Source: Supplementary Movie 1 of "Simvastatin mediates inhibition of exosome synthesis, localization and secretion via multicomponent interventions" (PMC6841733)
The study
The authors test whether simvastatin, a cholesterol-lowering drug, affects how cells make, transport and secrete exosomes, using cultured human cells and a mouse model of allergic airway inflammation.

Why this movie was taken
It is the untreated control; a companion movie shows cells given simvastatin for 12 h. Cultured cells were transfected with CD63-EGFP (green), which marks CD63-positive compartments, taken by the authors as multivesicular bodies, the compartments that contain exosomes. The line used for this movie is not stated in the text available. Live imaging was by TIRF microscopy, which mainly detects fluorescence close to the membrane facing the coverslip. Single panel, one green channel. The printed clock runs from 00:00.003 to 09:59.003, read as minutes:seconds, so about 10 min. The printed scale bar says 20000 µm, which is impossible for a cell and probably a calibration error; treat the scale as unknown.

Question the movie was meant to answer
In an untreated cell, how are CD63-positive compartments distributed near the plasma membrane, and how, if at all, do they move over time?

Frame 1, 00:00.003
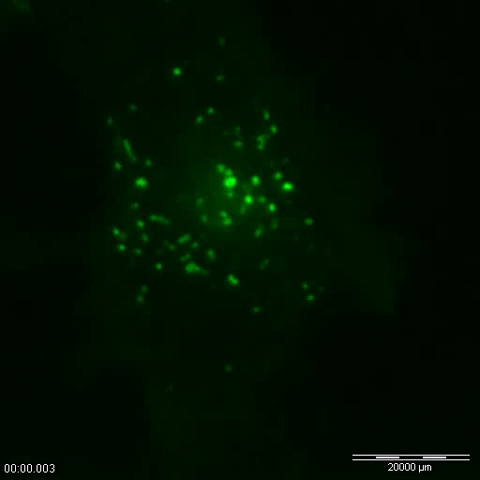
This cell is running its late endocytic pathway, in which endosomes mature into multivesicular bodies by budding small vesicles into their own lumen. CD63, a tetraspanin, is enriched in these membranes. In other cells, kinesin and dynein carry such compartments along microtubules; some fuse with lysosomes for degradation, while others reach the plasma membrane, where Rab GTPases and SNAREs help them dock and fuse, releasing the internal vesicles as exosomes. CD63-EGFP also labels late endosomes and lysosomes, so a spot alone does not reveal its fate. This untreated cell provides the baseline for asking whether simvastatin alters that traffic.

At the start, the cell holds several dozen separate CD63 compartments within TIRF range of its basal membrane. They are densest in the central region, where the brightest ones sit in a diffuse glow, probably from deeper perinuclear compartments, and only a few lie out in the faintly outlined periphery. Most are round, but some are elongated or touching, which could mean tubules, adjacent endosomes or movement during the exposure. Brightness varies with CD63 content, compartment size and distance from the membrane. Being near the membrane does not show docking or secretion, and one frame cannot show which compartments are moving.

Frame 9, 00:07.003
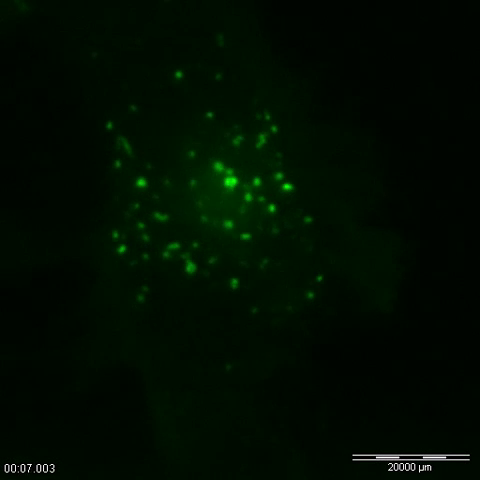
Within seconds, the cell shows two kinds of CD63 compartment: a majority held nearly in place and a minority in active transit. About two-thirds, including the brightest central ones, can be followed for 7 s without moving farther than their own width, so they are probably tethered, crowded or confined by cortical actin. By contrast, one compartment above the centre travels about five widths inward along a steady path, which suits dynein-driven transport along a microtubule better than diffusion, though neither is labelled.

Other compartments fade or appear, including near the periphery, as expected if they move in and out of the TIRF layer. Secretion would be hard to recognise here. In HeLa cells with a pH-sensitive CD63 reporter, release is a sudden stationary flash lasting 107 s on average, probably because exosomes stick to the cell surface (PMC5839777). CD63-EGFP already shines inside the compartments, so arrival at the membrane and release could look alike. Just below the centre, two neighbours now read as one spot, through fusion or simple overlap.

Two elongated compartments remain visible throughout, making exposure blur unlikely for them and favouring tubules or endosomes in contact.

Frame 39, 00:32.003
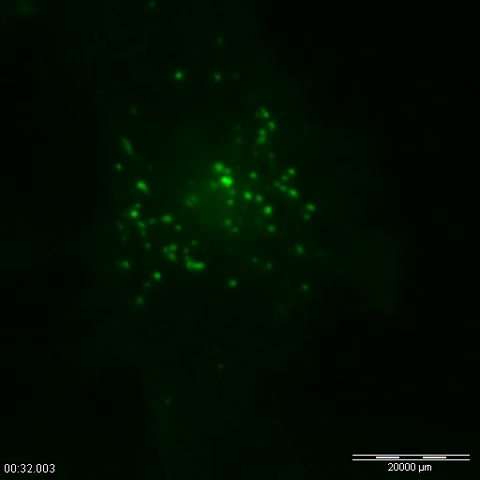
Over 25 s the cell keeps its overall CD63 pattern while rearranging many individual compartments, so the majority described earlier as nearly held in place is confined only briefly. The brightest central compartments and the long tubule-like one at the left edge stay put, but many others drift by a diameter or more. Such mixed behaviour suits compartments that alternate between tethering and short motor-driven runs.

Neighbours also meet and part. Below and to the left of the centre, two compartments come together by about 12 s and remain an elongated pair, which could be docking, partial fusion or close contact. At the right edge of the cluster, a bright, lengthening compartment gives way by about 27 s to a group of smaller spots, through fission, a cluster loosening or new arrivals. Just right of the centre, one compartment brightens by about half until 25 s, then drops below half its peak by 28 s while staying at its site, as approach to the membrane and withdrawal, or departure of a stacked partner, would produce.

A few compartments enter TIRF range far out in the periphery, one by 15 s, showing that traffic reaches there.

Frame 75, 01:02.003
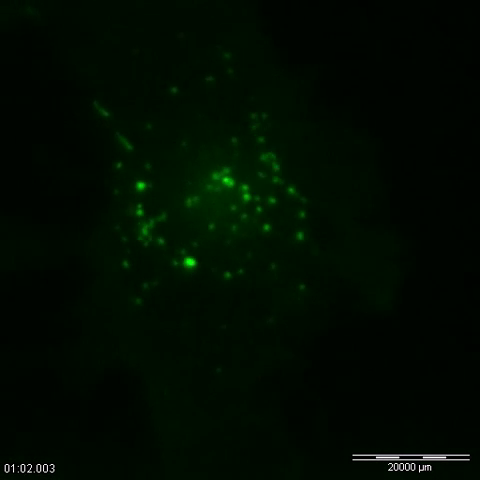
The cell is reshaping some CD63 compartments as well as moving them. Below and to the left of the centre, the elongated pair stays irregular until about 55 s, then becomes a compact body that is now the brightest in the cell. The neighbours probably merged or stacked, or moved closer to the membrane. Loss of acidity could add a little: EGFP on CD63's tail faces the cytosol on the limiting membrane, but on internal vesicles it faces their lumen, whose pH follows that of the compartment (PMC5839777).

At the left edge, a second tubule-like compartment enters TIRF range by 42 s and lengthens, almost in line with the first, as if both follow one microtubule. A branched structure also forms nearby by 42 s and persists, suggesting endosomal tubulation or a row of touching vesicles. At the upper right, compartments gather into a chain and then spread out, also consistent with a shared track.

To the right, below the level of the core, a compartment runs outward from about 41 s, brightens and vanishes by 47 s; no ring of signal spreads from it, so departure is likely. One far-peripheral compartment brightens, stays for roughly 15 s and is gone by 57 s, through departure or secretion.

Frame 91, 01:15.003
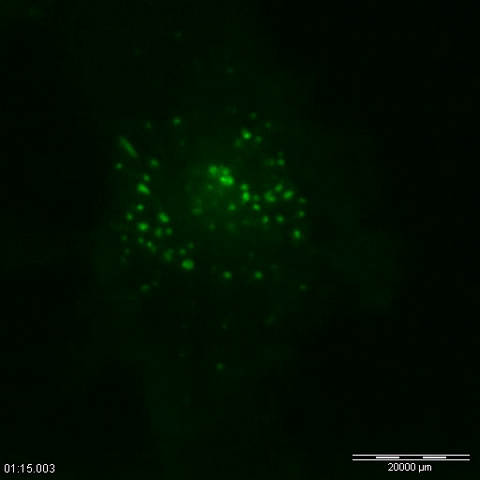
The cell separates a compartment from the bright body below and to the left of the centre, which weakens my earlier suggestion that the pair had merged. The body lengthens by 1:04 and resolves into two by 1:07. One compartment stays almost in place while the brighter one travels about four diameters toward the branched structure, then pauses by about 1:14. Stacked or loosely docked endosomes explain this most simply, with a motor pulling one away, though a brief fusion followed by fission is possible.

The branched structure breaks up over the same period into mostly separate round compartments. That favours a transient chain of touching vesicles over a stable tubule, but tubule fission would look similar. At the left edge, the outer tubule-like compartment fades by about 1:09 while the inner one persists, so the two are controlled separately; the outer one probably left TIRF range.

The central group stays put, and I see no spreading burst indicating secretion.

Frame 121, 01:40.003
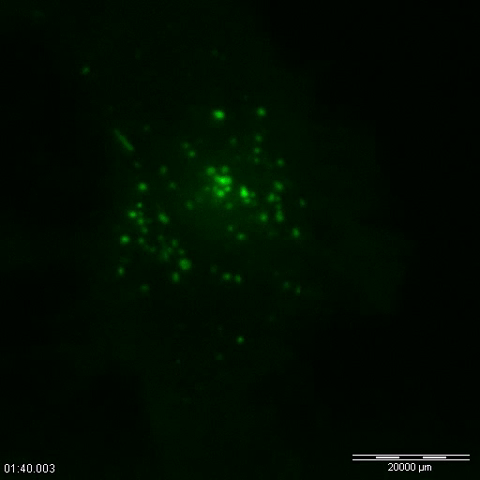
The cell's central CD63 group is gaining members, so it looks less like a fixed store than a meeting point that compartments join. An extra compartment comes into view beneath the brightest central pair by about 1:27, and by 1:40 a tight cluster sits there. Dynein-driven gathering near the microtubule-organising centre could do this, as could deeper compartments entering TIRF range.

Contacts elsewhere are brief. At the right edge, neighbours align into a rod by 1:24 and are separating again by 1:27, which suits touching vesicles better than a lasting tubule. Near the large body below and left of the centre, another compartment lies alongside at 1:32 and farther out by 1:40, apparently passing without merging. In contrast, the left-edge rod keeps its form while sliding slightly outward and thinning, supporting a true tubule.

The upper-right chain disperses. Above the centre, a bright compartment shows at 1:31–1:33 and is lost by 1:35; a bright one appears farther out by 1:38 and remains, possibly the same compartment after moving through deeper cytoplasm, though the path between is not visible. One far-peripheral compartment arrives by 1:32 and remains.

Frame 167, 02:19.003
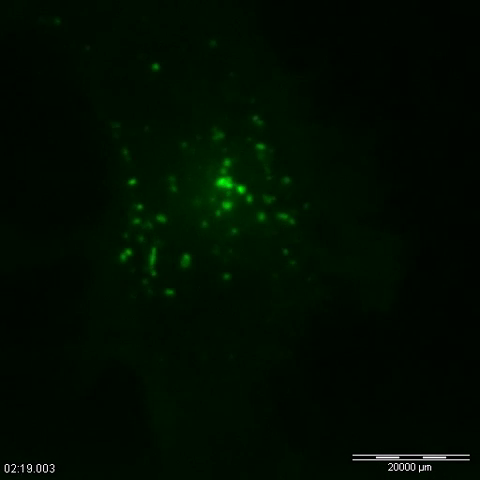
The cell is renewing the membership of its CD63 pool while keeping the overall layout. The central group loses compartments as well as gaining them: its brightest core stays, but the tight cluster beneath has thinned by 1:54, so it looks like a site of continuing exchange rather than simple gathering.

Tubule-like forms are also temporary. The left-edge rod shortens and gives way to a compact spot by 2:00, consistent with a retracting tubule, though tilting out of the TIRF layer would look similar. Another rod appears below and left of the centre by 2:12 and lengthens by 2:19, perhaps pulled out along a microtubule or formed by aligned vesicles.

Below the centre, one compartment holds its place from 1:49, almost doubles in brightness by 2:09 and is gone by 2:12, lost within about 2 s and leaving nothing behind. Approach, docking and fusion could produce that sequence. In HeLa cells, however, released CD63-bearing exosomes usually remain as a spot for much longer (PMC5839777), so rapid departure fits this clean loss better. Another compartment, near the large body, moves outward until about 2:00, then pauses, as intermittent motor transport would produce.

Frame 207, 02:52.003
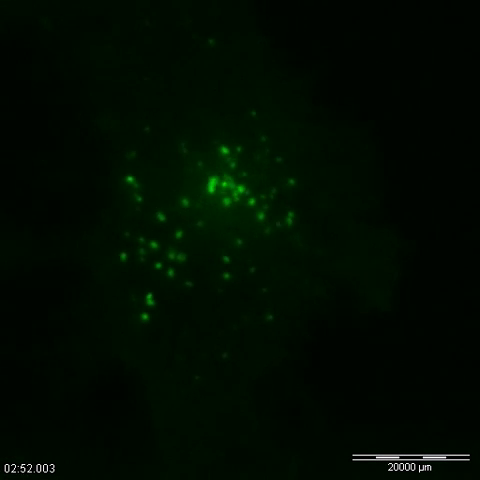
The cell is taking apart and rebuilding its CD63 clusters, so even the bright central core, which I described as staying put, is a temporary grouping. It loosens into several compartments by 2:35. A bright neighbour just below and left of it holds its place from 2:24 to 2:47; by 2:52 it is gone from there and an elongated body lies at the core's edge, probably after a short run to join another compartment.

Below and left of the centre, the rod slides outward by 2:30, and by 2:35 a bright, compact body sits farther along its path. Outward travel suits kinesin, and the rounding suits a retracting tubule or vesicles bunching up where transport stalls. By 2:52 two bodies lie there, perhaps through separation or a new arrival. The older large body also dims and resolves into two, again favouring loosely held endosomes.

A far-peripheral compartment disappears by 2:30. No spreading burst is visible, but a brief one could fall between samples.

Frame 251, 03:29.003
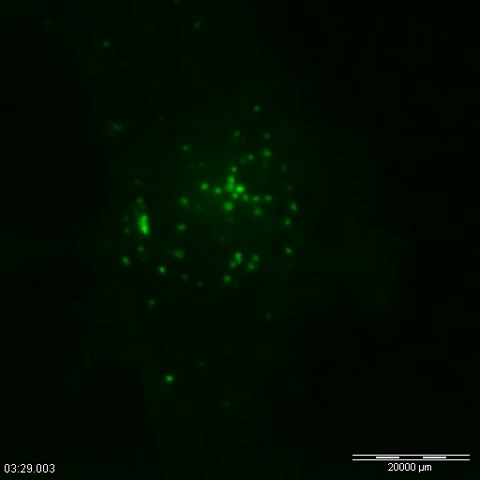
The cell's brightest CD63 assembly is now at its left side, because compartments meet there while the central core loosens. A compartment left of the core brightens by 2:57 and runs outward by 3:04, meeting others as a bent, branched body. This becomes compact by 3:17, brightens further by 3:24 and lengthens by 3:29. Shared tethers or opposing motors could hold such a cluster together; fusion would make a similar body, but earlier ones came apart again.

The elongated body at the core's edge dims between 3:04 and 3:17, leaving mostly separate round compartments, which supports my view of the core as a temporary grouping.

At the lower left, one compartment is gone by 2:57; its neighbour slides outward, thins and nearly fades by 3:24. By 3:29 a bright compartment lies far out in the periphery, perhaps after a kinesin-driven run, though I cannot trace its origin. Other compartments reach the upper-left periphery by 3:10, and one remains. I see no spreading burst.

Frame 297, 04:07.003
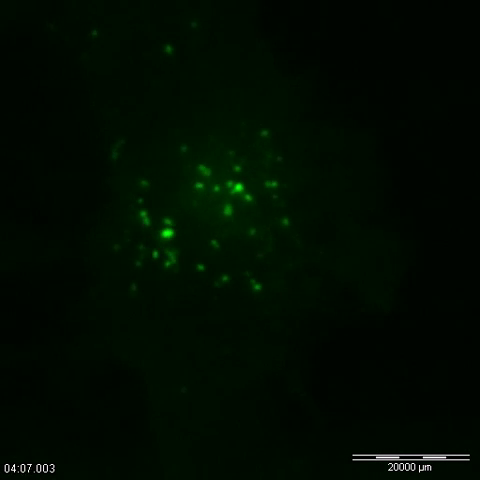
The cell moves its brightest CD63 assembly back and forth, as expected if opposing motors share a cargo. The left-side body tilts by 3:35 and travels about seven of its neighbours' widths toward the lower edge of the cluster, reaching a smaller compartment by 3:40. It then reverses and by 3:47 has come back about four widths on a path nearer the cell centre, dimmer and leaving smaller compartments behind. It shows two lobes at 3:54 and becomes compact and bright again by 4:07. A kinesin-dynein tug-of-war could explain the reversal: purified vesicles carrying both motors reverse without any regulator, often after being stretched (PMC10662051). The returning lobes again favour tethered endosomes over one fused body.

In the core, one bright compartment and another just below it hold their places throughout, which qualifies my view of the core as temporary: membership turns over around a few anchored compartments. Neighbours line up to the left by 4:00, then spread by 4:07.

The bright far-peripheral compartment stays until 3:35, shifts by about one width as it dims at 3:37, and is gone by 3:39; that movement favours departure over secretion. Others appear in the upper periphery, and a faint curved tubule-like form lengthens at the upper left.

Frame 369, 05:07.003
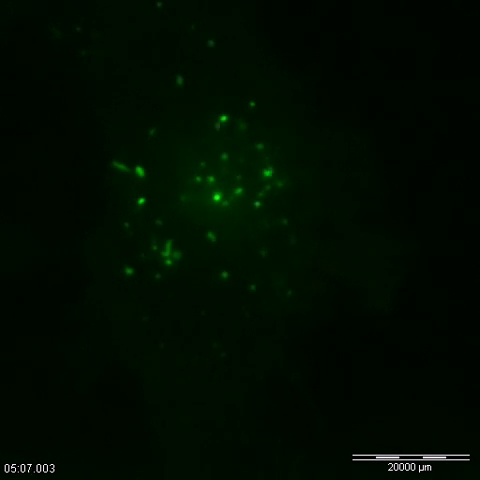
The cell dissolves its brightest CD63 assemblies while building longer-lasting structures at its left edge. The left-side body becomes lobed by 4:17 and gives way to dimmer separate compartments by 4:27, again favouring tethered endosomes. The core brightens at 4:17 and then loosens; by 4:37 the brightest compartment lies to its lower left and stays there. The two core compartments I called anchored were therefore only longer-lived members: one dims and the other is lost.

At the upper left, the curved form straightens and lengthens into a rod by 4:47, as a true tubule pulled along a microtubule would. A compartment moves to its inner end by 4:57, perhaps on the same track. Just below, another brightens by 4:47 and holds its place, probably tethered near the membrane. The lower-left branched structure changes shape but persists.

An upper-peripheral compartment holds still until about 4:22, runs inward some three widths by 4:30, then barely moves and dims sharply by 4:54. Such a short run between pauses suits intermittent dynein transport better than steady drag by cortical actin flow.

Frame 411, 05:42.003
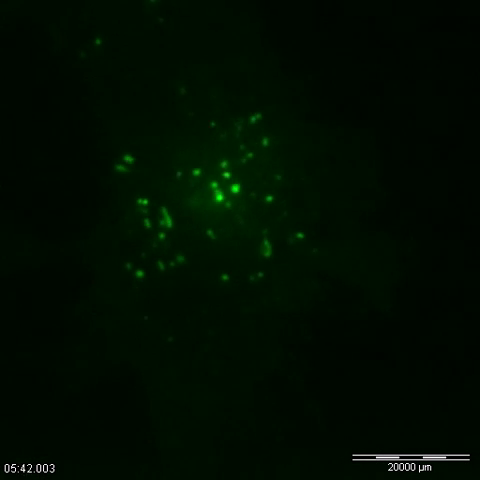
The cell is moving a tubule-like carrier out of its lower-left branched structure, showing that this was a gathering of separate CD63 compartments. The rod disengages by 5:24, then moves along the cell's left side by about its own length within some 10 s and stalls there through 5:42, tilting and thickening but staying a rod, as a motor-drawn tubule would; the smaller compartments stay behind. At the left edge, the compartment at the inner end of the other rod slides outward alongside it without merging, and the one below becomes a doublet, through fission or two touching endosomes separating.

Above the core, a bright compartment appears to run inward until about 5:24, then fades. The core's brightest compartment dims by 5:14 but brightens again in place by 5:37, probably through movement toward and away from the membrane.

At the lower right, a faint line visible from about 5:24 is replaced by a thicker, hollow-looking body by 5:42, perhaps a bent tubule or an enlarged endosome with CD63 in its outer membrane.

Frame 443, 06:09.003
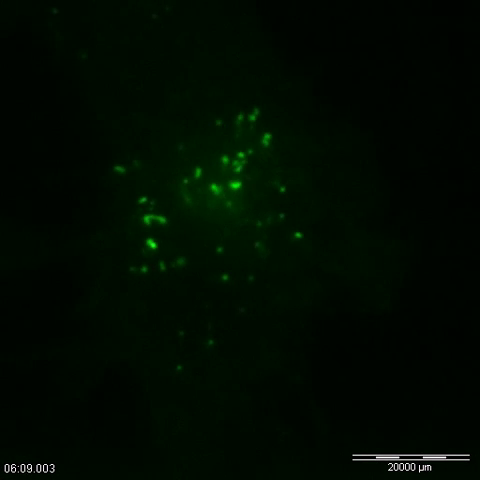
The cell is bending and turning a CD63 tubule while its neighbours stay local, suggesting that one part is held as another is pulled. On the left, the rod that left the branched structure stays where it stalled, curves by 5:50, has turned about halfway by 6:00 and lies nearly crosswise by 6:08. By 6:09 its outer end meets a neighbouring compartment to form a hooked body, through contact or fusion. Just below, a dim piece parts from that neighbour by 5:54, moves outward and brightens to outshine it by 5:59, through fission or two touching endosomes separating, followed by approach to the membrane; it remains.

At the lower right, the hollow-looking body fades to a faint line by 5:47, which favours a bent tubule over a stable enlarged endosome. A nearby compartment apparently moves down from beside the core, brightens by 5:55, holds through 6:01 and is nearly gone by 6:04. Docking followed by secretion could look like this, but so could withdrawal from the membrane, and CD63-EGFP alone cannot separate them.

The core's lower-left member dims while others cluster above. Three compartments occupy the lower periphery by 6:00 and remain, showing that outlying traffic continues.

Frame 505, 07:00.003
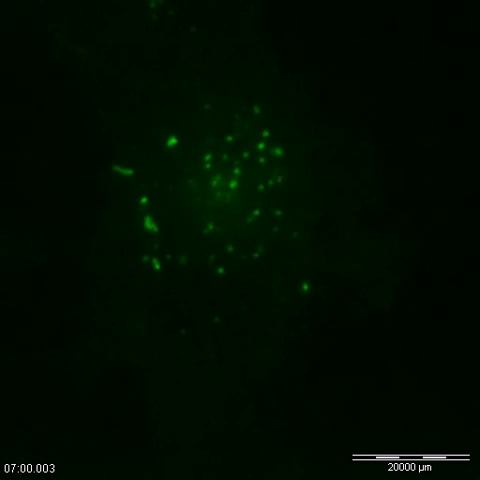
The cell collapses its left-side CD63 tubule and spreads its central group into dimmer, more scattered compartments, so both were transient arrangements. The hooked body straightens outward by 6:27, making it unlikely that contact had fixed its shape, but by 6:44 a compact, bright body sits in its place. A compartment lay beside it at 6:34, so the tubule probably retracted, joined that neighbour, or both. By contrast, the left-edge rod stays anchored and lengthens again by 7:00. The bright body below the hook slides outward and joins the lower-left row by 6:27.

The core's bright pair loses its left member abruptly at 6:40, and the other dims more slowly after 6:47. Above and left of the core, a compartment appears by 6:18, brightens while moving a short way inward, is faint from 6:30, then brightens threefold in place by 6:57, probably by rising toward the membrane. Farther out, another runs outward from 6:34 and is gone by 6:40, a brief visit to the TIRF layer. One reaches the lower-right periphery by 6:41 and remains, probably held there. The lower periphery keeps only two compartments.

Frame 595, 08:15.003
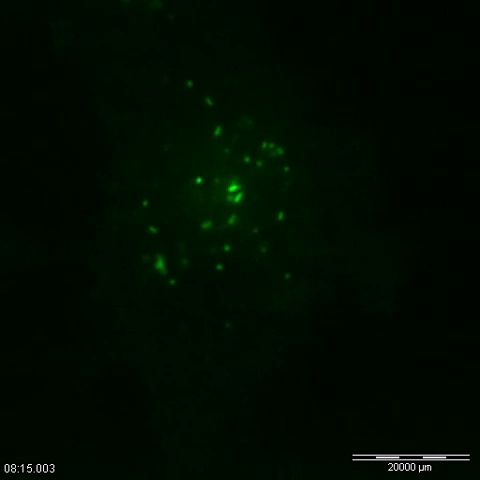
The cell rebuilds its central CD63 core while dismantling structures at its edges, though no compartment can be followed all the way from one to the other. The core dims by 7:37, but a bright body appears there by 7:44 and two elongated ones persist from 8:04, through inward transport or movement into TIRF range.

The left-edge rod shrinks to a spot by 7:14 and is gone by 7:25, so its anchoring was temporary. Below it, a compact body extends into a bent rod, then straightens and joins the lower-left row by 7:37, probably pulled along a microtubule.

At the lower-right periphery, newcomers join the held compartment. They read as one body at 7:37 but separate by 7:50, favouring contact over fusion. From 8:01 the outer two close up, shift inward and fade one after the other, leaving a faint compartment by 8:10. Fading while moving inward favours withdrawal over secretion.

Below the core, one compartment is bright from 7:04 until about 7:17 and dims in place without disappearing, suggesting approach and withdrawal rather than full release. Compartments line up above the core by 8:15; the outer two probably shift inward, perhaps on a shared track.

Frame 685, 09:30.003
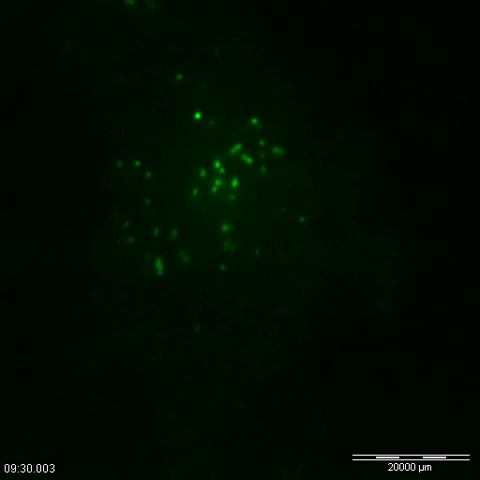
The cell breaks up its central CD63 core and spreads its members upward and toward the left side, repeating the earlier gather-and-disperse cycle. The two elongated core bodies persist at 8:27 but have given way to separate compartments by 8:42. A bright body forms there again by 8:56 and holds until 9:06, then loses most of its signal within 2 s, leaving a looser group above. Several compartments populate the left side by 9:30, through outward transport or entry into TIRF range.

Toward the lower right, inward of the earlier held compartment's site, a bright, elongated body appears by 9:02. At 9:07 it falls to a third of its brightness in a single step, and the dim remnant keeps its place until 9:22 before vanishing by 9:24. Release that leaves exosomes stuck to the cell surface could look like this, but so could the departure of one of two touching compartments, with the other leaving later.

By contrast, the lower-left body stays in place while changing outline, probably as a tethered cluster. Above the core, the two inner compartments of the line hold position through 8:40, which weakens my suggestion of shared inward transport. A bright compartment beside them is present from 8:40 to 8:56. Another nearby compartment brightens by 9:12, then jumps outward to nearly the same site at about 9:22 and stays.

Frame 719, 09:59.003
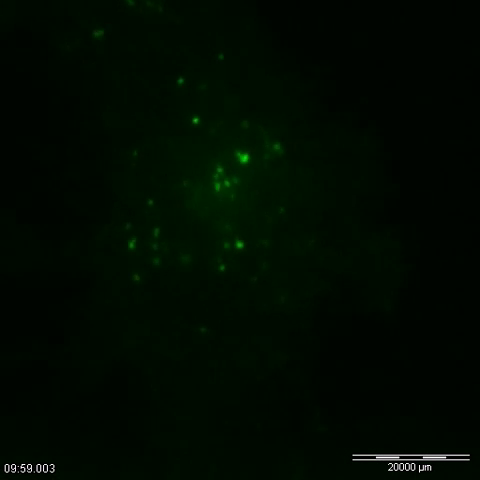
The cell ends the recording still exchanging CD63 compartments between clusters. Above the core, two elongated compartments meet by 9:35, part by 9:44 and form one compact, lobed body by 9:54, so repeated tethering explains them better than early fusion, though the last contact could be fusion. A bright core compartment appears abruptly at 9:39, holds until 9:50, then dims over the next 10 s. Below the core, another brightens in place from 9:52.

The lower-left body breaks into small spots by 9:44, so its tether was temporary. Beside it, a compartment becomes a doublet by 9:50; one partner stays while the other moves steadily outward through 9:59, as a kinesin-driven run would. The left-side group thins, while a compartment reaches the upper-left periphery by 9:40, stays and brightens, probably held near the membrane.

Over ten minutes, this untreated cell keeps a centrally concentrated but mobile CD63 pool with sparse peripheral visits. Compartments that flare, hold or abruptly vanish show approach to and loss from the membrane layer, but CD63-EGFP does not separate withdrawal from exosome release, so the movie documents traffic rather than secretion.

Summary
This untreated cell keeps its CD63 compartments in constant exchange between a central pool and a sparsely visited periphery. In other cells, kinesin and dynein carry late endosomes and multivesicular bodies along microtubules, while tethers and cortical actin hold them between runs. The movement here fits that scheme, though neither motors nor tracks are labelled. At 0:00 several dozen compartments lie near the basal membrane, densest around the centre. Most barely move over 7 s, but many shift by 0:32. Clusters then form and come apart: the lower-left body splits by 1:07, a bright left-side assembly forms by 3:29, moves out and back by 3:47, and disperses by 4:27. The core gathers and loosens repeatedly through 9:07. Tubule-like carriers extend, slide and bend, as in the hooked body at 6:09, which gives way to a compact one by 6:44. At 9:59 a smaller central group remains, with a few outlying compartments.

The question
The movie answers this partly. Distribution is clear: at 0:00, 1:15, 3:29, 6:09 and 9:59, most CD63 compartments lie in the central region and few in the periphery. Movement is also clear in kind: pauses, short runs, a reversal, transient contacts, and appearance or loss within the TIRF layer. The 0:00–0:32, 3:29–4:07 and 5:07–6:09 frames show this best. Over 7 s about two-thirds stay within their own width, while runs cover three to seven widths in about 7–10 s; real speeds cannot be given without a valid scale. Exosome release remains undetermined. In HeLa cells it appears as a stationary flash lasting 107 s on average with a pH-sensitive CD63 tag (PMC5839777), and CD63-EGFP, already bright inside compartments, cannot separate that from arrival. Bright compartments do not spread into the surrounding membrane as they vanish (dim or very brief events could be missed), and several move or disappear cleanly, which favours withdrawal for those. One cell cannot establish a typical baseline, and CD63 does not separate multivesicular bodies from lysosomes.

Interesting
First, fewer compartments are detectable at the end than at the start, by roughly 40–50%. The diffuse cell signal fades by about a quarter, and allowing for that still leaves a decline of about 40%, so uniform bleaching does not explain it all. Focus drift, net withdrawal or secretion could supply the rest. I am confident of the decline, not its cause. Alternating TIRF with widefield imaging, plus a bleaching control, would test it.

Second, some CD63 carriers look tubular and bend while moving (5:24–6:27). They could be late-endosomal or lysosomal tubules, which in other cells need a kinesin, StARD9, and carry cholesterol-rich membrane (PMC10203878). I am fairly confident for the hooked body, less so for rods that may be aligned vesicles. Super-resolution imaging with lysosomal and microtubule markers, then nocodazole, would help.

Third, neighbours repeatedly meet and separate (0:32–1:07, 3:29–4:27, 9:35–9:54), suggesting tethering or kiss-and-run more often than full fusion; late endocytic organelles in HeLa cells are held by filamentous tethers that are probably HOPS (PMC8186482). My confidence is moderate, because overlap can mimic contact. Photoactivating CD63 in one compartment would show whether membrane mixes, and depleting HOPS would test the tether.

